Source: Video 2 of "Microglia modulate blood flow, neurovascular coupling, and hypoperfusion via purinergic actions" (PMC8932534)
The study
The authors ask whether microglia, the brain's resident immune cells, have any part in regulating cerebral blood flow (CBF) in mice, by removing microglia or interfering with them and measuring blood flow.

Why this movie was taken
It belongs to the whisker-stimulation experiments. Mildly sedated (ketamine-medetomidine) C57BL/6J mice were imaged through the intact skull by laser speckle contrast imaging, which measures relative perfusion without a label. Left panel, "Control": control diet. Right panel, "Depleted": PLX5622 diet for 3 weeks to eliminate microglia. The left whiskers were stimulated (in this protocol 30 s at about 4-5 Hz, repeated 6 times; which repeat is shown is not stated). These are difference images relative to baseline; the colour bar runs from cyan through black to red, presumably decrease to increase (numbers not legible). The white rectangle marks the right barrel cortex, contralateral to the stimulated whiskers. The printed clock runs 00:00 to 00:37, presumably min:s. Stimulus onset is not known; no scale bar.

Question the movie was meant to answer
How does blood flow in the barrel cortex behave around whisker stimulation in mice with and without microglia?

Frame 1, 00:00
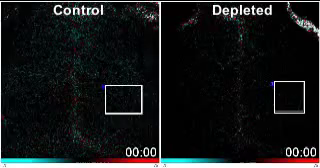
Whisker deflection drives trigeminal afferents that cross in the brainstem, relay through the thalamus and excite the opposite barrel cortex, so stimulating the left whiskers should engage the boxed right barrel field. In other work, active neurons and interneurons there, together with astrocytes and endothelium, release or relay signals such as nitric oxide, prostaglandins and potassium. These relax arteriolar smooth muscle and pericytes, and blood flow rises within a second or two: neurovascular coupling. Microglia also touch vessels and neurons with their processes and can sense ATP and convert it to adenosine, a vasodilator, so they could plausibly shape this response. Comparing a control mouse with one fed PLX5622, which blocks the CSF1 receptor microglia need to survive, tests whether they do.

At this moment the barrel cortex of both mice is perfused close to its reference level, since the boxed area shows almost no net change; near-black here means unchanged flow, not absent flow. The control cortex has faint scattered deviations, leaning toward decrease in front and mixed along the midline, where the sagittal sinus runs. With no organised territory, these are probably speckle noise or small spontaneous fluctuations. Neither mouse shows an evoked response yet, and resting flow cannot be compared between them because each is shown relative to its own baseline.

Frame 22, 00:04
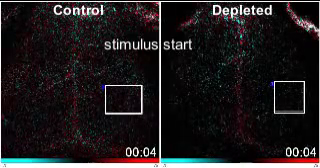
Whisker stimulation is only now beginning, as the on-screen cue shows by 00:04, so the preceding seconds are a pre-stimulus baseline. Barrel neurons would fire within tens of milliseconds of deflection, but in other work arterioles take roughly half a second to a second to dilate visibly, so little evoked flow is expected yet.

The control cortex has nonetheless drifted from slight decrease toward slight increase. This drift began before the cue and spans both hemispheres, with the barrel field only faintly raised along with the rest. A local response to left-whisker input should favour the right barrel cortex, so this is more likely slow vasomotion or a shift in blood pressure or arousal under light sedation, though a first trace of coupling in the box cannot be excluded. The depleted mouse also fluctuates, mainly along the midline, where flow rises slightly toward the back, while its barrel field stays near baseline. This small difference between the mice is not yet evidence of a microglial effect.

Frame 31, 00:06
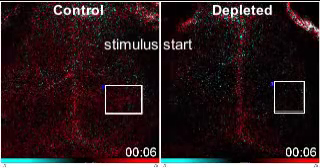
Blood flow in the control cortex is now rising in earnest, climbing smoothly over the first two seconds or so after the cue. The boxed barrel field has moved clearly above baseline, on a time scale that fits arteriolar dilation by neurovascular coupling. However, the left hemisphere and posterior cortex rise with it, and the box stands out little from its surroundings. The barrel response is therefore probably superimposed on a brain-wide increase, perhaps from arousal or blood pressure, that continues the drift seen before the cue.

The depleted mouse's barrel field remains close to baseline, although flow increases along its posterior midline, probably in the sagittal sinus and the veins joining it. Because the sinus drains wide areas of both hemispheres, its rise suggests a systemic change and does not report barrel activation. The barrel fields are diverging in the direction expected if microglia support coupling, but the control's global rise could account for much of this difference, and a delayed response remains possible.

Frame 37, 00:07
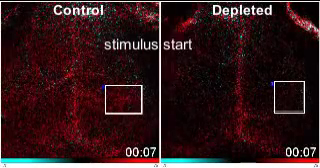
The control barrel cortex may now be starting a response of its own. About three seconds after the cue, flow in the boxed field has risen steadily and is higher than in the cortex just in front of and behind it, as expected if active barrel columns are dilating their arterioles. However, the matching left cortex has risen almost as far as the box as a whole, and only the middle of the field is slightly ahead of it, so input from the left whiskers cannot yet explain most of the rise. The strip between the box and the midline is at least as high as the box, possibly because dilation is conducted along pial arteries, because neighbouring somatosensory cortex is recruited, or because it shares the widespread increase.

In the depleted mouse, earlier scattered decreases over the left hemisphere fade, and flow rises along the midline and across the posterior cortex. Its barrel field has only just begun to lift above baseline, by about as much as the matching left cortex, so no response of its own is visible yet. The rise starts a second or more later than in the control, but this holds for both hemispheres, so the gap cannot be assigned to the barrel field or to microglia.

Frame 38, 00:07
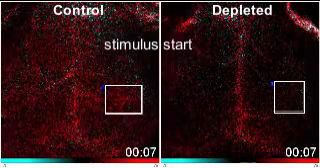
Flow in the control mouse edges up further within the same clock second, most along the midline behind the middle of the brain and in the strip between the midline and the barrel field. The barrel field rises a little too, with a modest lead over the cortex just in front and behind. The midline increase probably reflects faster drainage through the sagittal sinus and adjoining veins. Because the sinus collects from both hemispheres, this fits the widespread rise better than outflow from the barrel field alone. The raised strip between the midline and the box persists, so it is probably more than speckle flicker, but these frames cannot show whether it reflects conducted dilation or neighbouring cortex.

In the depleted mouse, flow strengthens slightly around the posterior midline while the barrel field stays barely above baseline. Some blood-flow increase is therefore occurring without microglia, but it has not become a distinct barrel response.

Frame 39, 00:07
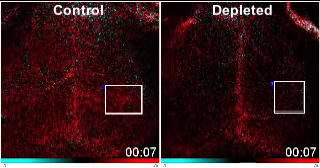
The control barrel cortex holds its early response, and flow in the boxed field is at most marginally higher than a fraction of a second earlier. The increase is uneven: it is strongest near the middle of the box and weaker toward its lateral and posterior edges. Such a focus could reflect the most active barrel columns or a pial arteriole feeding them, but without a vessel map these cannot be separated, and the change is close to speckle flicker. The matching left cortex and the posterior cortex also rise slightly, so the local response still rides on a broader increase.

The depleted mouse's barrel field also lifts a little, along with the cortex around it and on the left, and shows no comparable focus, while flow stays raised along its midline and posterior cortex. The start cue has disappeared, but with 30 s trains in this protocol the whiskers are probably still being stimulated, so a later response in this mouse remains possible.

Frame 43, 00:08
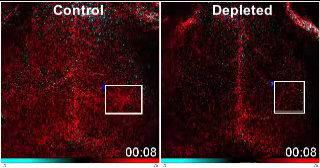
The control barrel cortex is now mounting a clearer local hyperaemia. About four and a half seconds after the cue, flow in the middle of the boxed field climbs steadily and the raised area spreads to fill more of the box, while cortex just behind it stays much lower. For the first time the field also clearly leads the matching left cortex, as expected from crossed whisker input. Because the focus noted earlier has persisted and grown in the same place, it is unlikely to be speckle flicker. It fits arterioles continuing to dilate over active barrel columns while whisker input lasts. The strip toward the midline, the sinus region and the left hemisphere also rise, so much of the gain is still shared.

In the depleted mouse, flow edges up across both hemispheres, and the right barrel field rises faster than the cortex in front of it or the matching left cortex. It is not yet distinct from the cortex behind it or toward the midline, so this could be an early evoked response or part of a raised right posterior territory. Its flow remains less than half the control's on the display scale. One animal per group cannot establish that microglia cause the gap.

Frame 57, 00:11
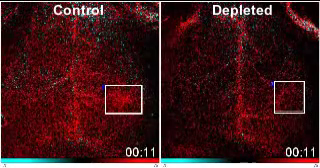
The control barrel cortex has reached its strongest hyperaemia so far and is holding it. Flow in the middle of the boxed field climbs until about 00:10, then stays nearly level to 00:11, some seven seconds after the cue. A fast rise followed by a plateau suggests that arterioles have dilated to a level set by continuing whisker input, with vasodilator signals balancing the return of smooth muscle tone. The matching left cortex levels off a little earlier and lower, so the right field's lead widens to roughly a quarter of its total signal. This lead is what crossed whisker input can explain; most of the remaining rise is shared with the left hemisphere.

In the depleted mouse, the right barrel field keeps climbing and now forms a focus of its own, strongest in its anterior and medial part. It is nearly twice as high as the matching left cortex and above the cortex in front of and behind it. Total flow in the field is only about half the control's on the display scale, but its lead over the left side is nearly as large. A whisker-evoked increase therefore probably occurs without microglia. The smaller total largely reflects a weaker bilateral rise, which could come from microglial loss, deeper sedation or a difference between animals. Flow also rises along thin lines joining the midline, probably surface veins, and the oblique shape of the focus may include a pial vessel.

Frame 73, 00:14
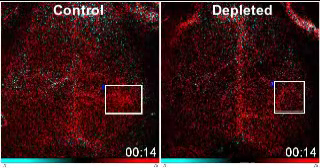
The widespread flow increase in the control mouse is now ebbing, while most of the barrel hyperaemia remains. From about 00:12 to 00:14, flow falls back gradually along the midline sinus and over the left and anterior cortex, and scattered decreases spread in front of the barrel level. The barrel field loses about as much as the matching left cortex, so its lead over that cortex is unchanged. This separation supports two components: a brain-wide rise, probably from arousal or blood pressure, that is fading, and local dilation probably sustained by continuing whisker input. The local loss can be explained by the shared component leaving, although some adaptation of barrel neurons cannot be excluded.

In the depleted mouse, flow slips in the most posterior cortex, while the barrel field holds its increase as a plateau, still strongest on its medial side and nearly twice as high as the matching left cortex. That persistence fits a sustained evoked response. It looks reduced against the control in total and in its lead over cortex in front and behind, but only slightly reduced in its lead over the left hemisphere, so coupling here is clearly not abolished.

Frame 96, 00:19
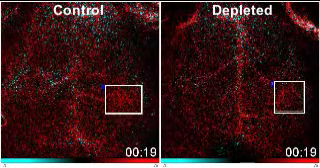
The control barrel cortex is keeping much of its hyperaemia while the brain-wide rise continues to drain away. From 00:14 to 00:19, flow falls by about a third along the midline sinus and by roughly a fifth over the left hemisphere. The barrel field also loses slightly less than a fifth and is now the clearest raised territory, about 15 seconds after the cue. Its lead over the matching left cortex shrinks only slightly. Such persistence fits arterioles held partly dilated by whisker input that is probably still running, with the slow loss reflecting the departing shared component, modest neuronal adaptation or both. The strip between the midline and the box dims by about a third, so its earlier rise was probably shared more than specific to the barrel response.

In the depleted mouse, the barrel field holds its plateau until about 00:18, still favouring the medial side, then begins to slip, while the midline increase weakens too. Its lead over the matching left cortex narrows, partly because that left cortex keeps a slow rise until about 00:17. The evoked response thus appears to persist, below the control's, but to lose strength a little sooner. Whether that reflects absent microglia or weaker sensory drive in this animal remains unresolved.

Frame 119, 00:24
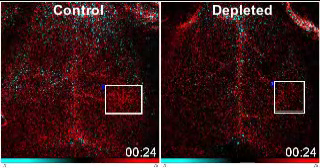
The control mouse's brain-wide flow component is rising again, so the ebb described to 00:19 was a trough and not a final decay. From about 00:20 to 00:21, flow climbs gradually along the midline and over the left and posterior cortex. A slow rise and fall like this fits vasomotion or shifting blood pressure or arousal under light sedation better than a single surge at stimulus onset. The barrel field stays the strongest cortical territory about 20 seconds after the cue and gains slightly, by about as much as the matching left cortex, so the shared rise probably adds to dilation sustained by whisker input. A thin line between midline and barrel field sharpens, probably a surface vein draining toward the sinus or a pial artery.

In the depleted mouse, the barrel field loses roughly a quarter of its raised flow, and the sinus and cortex toward the midline drift down too. The anterior and lateral left cortex holds nearly level, so the barrel loss is not simply a fall in shared flow. The field still stands above the cortex in front, behind and on the left, mainly through its medial part, but its lead over the left is now well under the control's. An evoked response that fades earlier without microglia would look like this, as would adaptation or weaker sensory drive in this animal.

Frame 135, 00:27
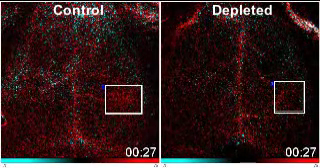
The control mouse's shared flow component is falling again, completing a second rise and ebb on top of a steadier barrel response. After holding until about 00:25, flow declines gradually over the left hemisphere, the midline sinus and posterior cortex, while decreases spread through anterior cortex. The two crests lie very roughly 14 seconds apart, which suits slow vasomotion (near 0.1 Hz in other work) or a blood-pressure oscillation, though two cycles cannot establish a rhythm. The barrel field dims by about as much as the matching left cortex, keeps its lead over it, and remains the clearest hyperaemic territory about 24 seconds after the cue, probably because whisker input still holds its arterioles dilated. The surface vessel between midline and barrel field fades with the background, so its flow probably follows the shared swing at least in part.

In the depleted mouse, flow slips further in the barrel field and in right cortex in front of it. An increase persists on the field's medial side, but the field's lead over the matching left cortex has shrunk to a small fraction of the control's. The local difference between the mice is therefore clearer now than early in the train: the control's lead is sustained while the depleted mouse's has largely run down.

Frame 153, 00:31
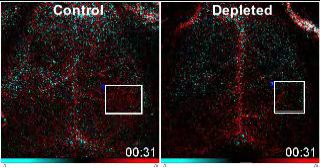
The control barrel cortex is now losing much of its hyperaemia along with the rest of the brain. From about 00:28 to 00:31, flow in the boxed field falls gradually, as it does over the left hemisphere, the midline and posterior cortex. Until about 00:29 the field loses no more than the matching left cortex, but after that its lead begins to shrink too, so the local dilation itself is waning. The field still stays above its neighbours about 27 seconds after the cue. If the train lasts 30 s, this local decline precedes its end, which suggests adaptation of barrel neurons or of the vascular response on top of the falling shared component. The surface vessel leading toward the midline also fades, but later than the surrounding cortex, so it may partly carry the local response.

In the depleted mouse, decreases spread over anterior and lateral cortex of both hemispheres, and the barrel field sinks close to baseline, keeping only a thin raised line medially, probably a vessel. The sinus does not follow: its flow stays raised and even increases slightly after 00:29, so it is a poor proxy for this surface cortex.

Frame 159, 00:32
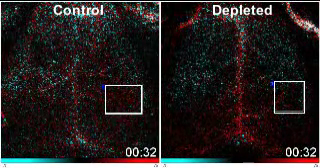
The control barrel cortex continues to lose hyperaemia, gradually and without a sudden drop, about 28 to 29 seconds after the cue. Flow in the boxed field falls by about a third over roughly a second, while the midline and the cortex between it and the barrel field also slip, and the vessel-like line there becomes hard to follow. A small raised patch survives within the field, so some arterioles there are probably still partly dilated. The matching left cortex loses less, so the fall is partly an ebbing systemic component and partly a loss of the local response, perhaps through neuronal adaptation. However, the exact end of the whisker train has not been shown, so early recovery after stimulation cannot be excluded.

In the depleted mouse, decreases become slightly more evident over anterior and lateral cortex, while the sinus and posterior cortex stay raised. Its barrel field remains near baseline apart from the faint medial trace. The difference between the two fields is therefore shrinking mainly because the control response is waning, not because a late response has appeared without microglia.

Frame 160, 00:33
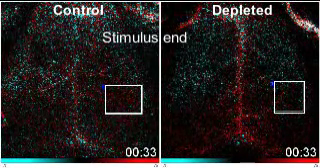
Whisker input stops at about 00:33, as the end cue shows, roughly 29 s after the start cue and in line with the 30 s train. If the cue is placed exactly, the control hyperaemia faded from about 00:28 while the whiskers were still being deflected. Its lead over the matching left cortex had held to about 00:29 and fell by more than half before the cue, so the ebb of shared flow is not enough. Adaptation of barrel neurons or of the vascular response probably contributes, unless the cue comes slightly late.

The control barrel field dims at most slightly in this interval and keeps a weak patch of raised flow. Barrel firing should fall within a fraction of a second of the last deflection, but in other work arterioles take seconds to regain tone as vasodilator signals clear, so no abrupt drop is expected yet.

The depleted mouse does not visibly change: its barrel field stays near baseline while the sinus remains raised. Its smaller barrel focus, clearest in the first half of the train, had already run down by now, and no late response replaced it. Thus the two mice differ in the size and duration of the response, not in a simple delay, although weaker sensory drive in this animal remains possible.

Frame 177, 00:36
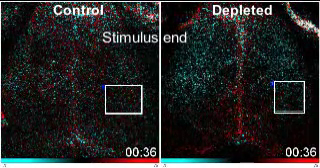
The control barrel cortex is now returning to baseline. In the three seconds or so after whisker input ends, the remaining weak patch in the boxed field fades gradually, mostly within the first two seconds, until it hardly differs from neighbouring cortex. This pace fits arteriolar smooth muscle regaining tone as vasodilator signals clear, since firing itself should stop almost at once. Flow also falls along the midline and in posterior cortex, but the matching left cortex loses only about a third as much as the barrel field, so most of the loss is local. Because the local response was already waning before the cue, with no sharper fall at it, stimulus offset probably explains only part of the loss.

In the depleted mouse, decreases deepen steadily over anterior and lateral cortex of both hemispheres, while the rises along the posterior sinus and in posterior cortex weaken. The barrel field slips slightly below baseline with them. Because the fall is bilateral, it is more likely a drop in blood pressure or arousal than a post-stimulus undershoot. The control's left hemisphere shows no comparable drop, so this shift belongs to the depleted animal.

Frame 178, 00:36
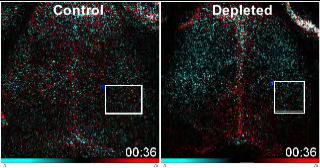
Perfusion does not visibly change in either mouse over this fraction of a second; only the end-of-stimulus caption disappears, which marks no new event in the whisker input. The control barrel cortex stays near baseline, with a trace of raised flow too weak to tell from speckle noise. The depleted mouse keeps its bilateral decreases over anterior and lateral cortex and its raised sinus, with its barrel field close to or just below baseline.

This stillness is expected, because arteriolar tone and blood pressure shift over seconds. About three seconds after the last deflection, most of the control's evoked dilation has probably reversed. The two barrel fields, clearly different during the train, now look nearly alike, so the contrast between these animals was largely confined to the stimulation period. That could reflect weaker neurovascular coupling without microglia. However, the left hemispheres also differed during the train, so much of the contrast is not specific to the barrel field, and weaker sensory drive or deeper sedation in this one depleted mouse would look similar.

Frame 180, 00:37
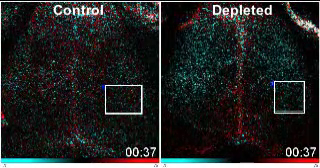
Perfusion does not visibly change in either mouse as the recording reaches 00:37, about four seconds after the whisker input stops. The control barrel field stays near its reference level and blends into neighbouring cortex, so little or no evoked dilation remains and there is no sign yet of a post-stimulus undershoot. The depleted mouse keeps its bilateral anterior and lateral decreases and its raised sinus, with the barrel field at or just below baseline. A systemic shift that outlasts the train is still the likelier reason than a local effect of whisker input.

The control barrel field thus gained flow within seconds of onset, held a local lead for most of the train and lost it around the end. The depleted field formed a smaller focus that peaked in the first half of the train and faded earlier. This is compatible with microglia supporting neurovascular coupling, which would be reduced rather than lost without them. In other work, whisker-evoked firing in barrel cortex was unchanged after PLX5622 (PMC13022531), which makes a general loss of sensory drive less likely. However, neural activity was not measured here, and one animal per group with different bilateral flow cannot exclude deeper sedation, weaker drive in this animal or another effect of PLX5622.

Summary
Whisker deflection excites the opposite barrel cortex. In other work, active neurons, astrocytes and endothelium then relax arterioles, raising local flow. Both barrel fields began near baseline, though flow in the control mouse was already drifting up across both hemispheres just before the cue at about 00:04. By 00:07 the control barrel field rose above the cortex just in front of and behind it, and by 00:08 it also clearly led the matching left cortex. It was strongest from about 00:09 to 00:13. Brain-wide flow ebbed (00:12–00:19), rose slightly (from about 00:21) and ebbed again (from about 00:25), while the field's lead over the left side stayed fairly steady until about 00:29. That lead then fell by more than half before the 00:33 end cue, and the field was near baseline by 00:36. The depleted mouse's barrel field also formed a focus, strongest anteriorly and medially, which grew to about 00:11 and held until about 00:18. It reached roughly half the control's total, faded from then to 00:31, and ended at or slightly below baseline as flow fell over anterior and lateral cortex on both sides.

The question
The movie answers this partly. In both mice, right barrel flow rises within seconds of left-whisker stimulation and exceeds the matching left cortex. In the depleted mouse the total rise is about half as large on the display scale, the lead over cortex in front and behind is smaller, and the response fades earlier, so it looks reduced rather than abolished. Early in the train, however, its lead over the left hemisphere is nearly as large as the control's, so much of the visible gap comes from a weaker bilateral rise. Frames at 00:11 and 00:19 show both foci best, and 00:27 shows the difference in duration; 00:00 and 00:37 show the fields alike outside stimulation. Microglia supporting neurovascular coupling would fit. Other groups' microglial ablation also blunts whisker-evoked flow (PMC12454696), and evoked firing was unchanged after PLX5622 (PMC13022531). Here there is one animal per group, background flow differs, neural activity is unmeasured and the repeat shown is unknown. Cause is not established.

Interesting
1. Control flow swings across both hemispheres, with crests around 00:10 and 00:24, while the depleted mouse's left cortex makes one lower plateau. This could be vasomotion, blood pressure or arousal; I am moderately confident it is systemic. Long resting recordings with arterial pressure, EEG and several mice per group would test whether microglia matter.

2. Late in the train and afterwards (00:31–00:37), the depleted mouse loses flow over anterior and lateral cortex on both sides, while its sinus stays raised and even gains slightly between about 00:29 and 00:32. This could reflect falling pressure, surface vasoconstriction or sinus drainage from other regions. The pattern is clear but its cause is not. Pressure and CO2 monitoring with two-photon vessel diameters would help.

3. The lead of the barrel field over the matching left cortex fades in the depleted mouse from about 00:15 but in the control only from about 00:29, still some four seconds before the end cue. Adaptation, loss of a slow vasodilator signal that microglia help to make, or differing sedation could explain this; I have low confidence in separating them, and slightly late cues or smoothing of the displayed images over time would shift the timing. Simultaneous calcium or field-potential recording, with averaging over all six repeats and subtraction of the opposite hemisphere's flow, would help.

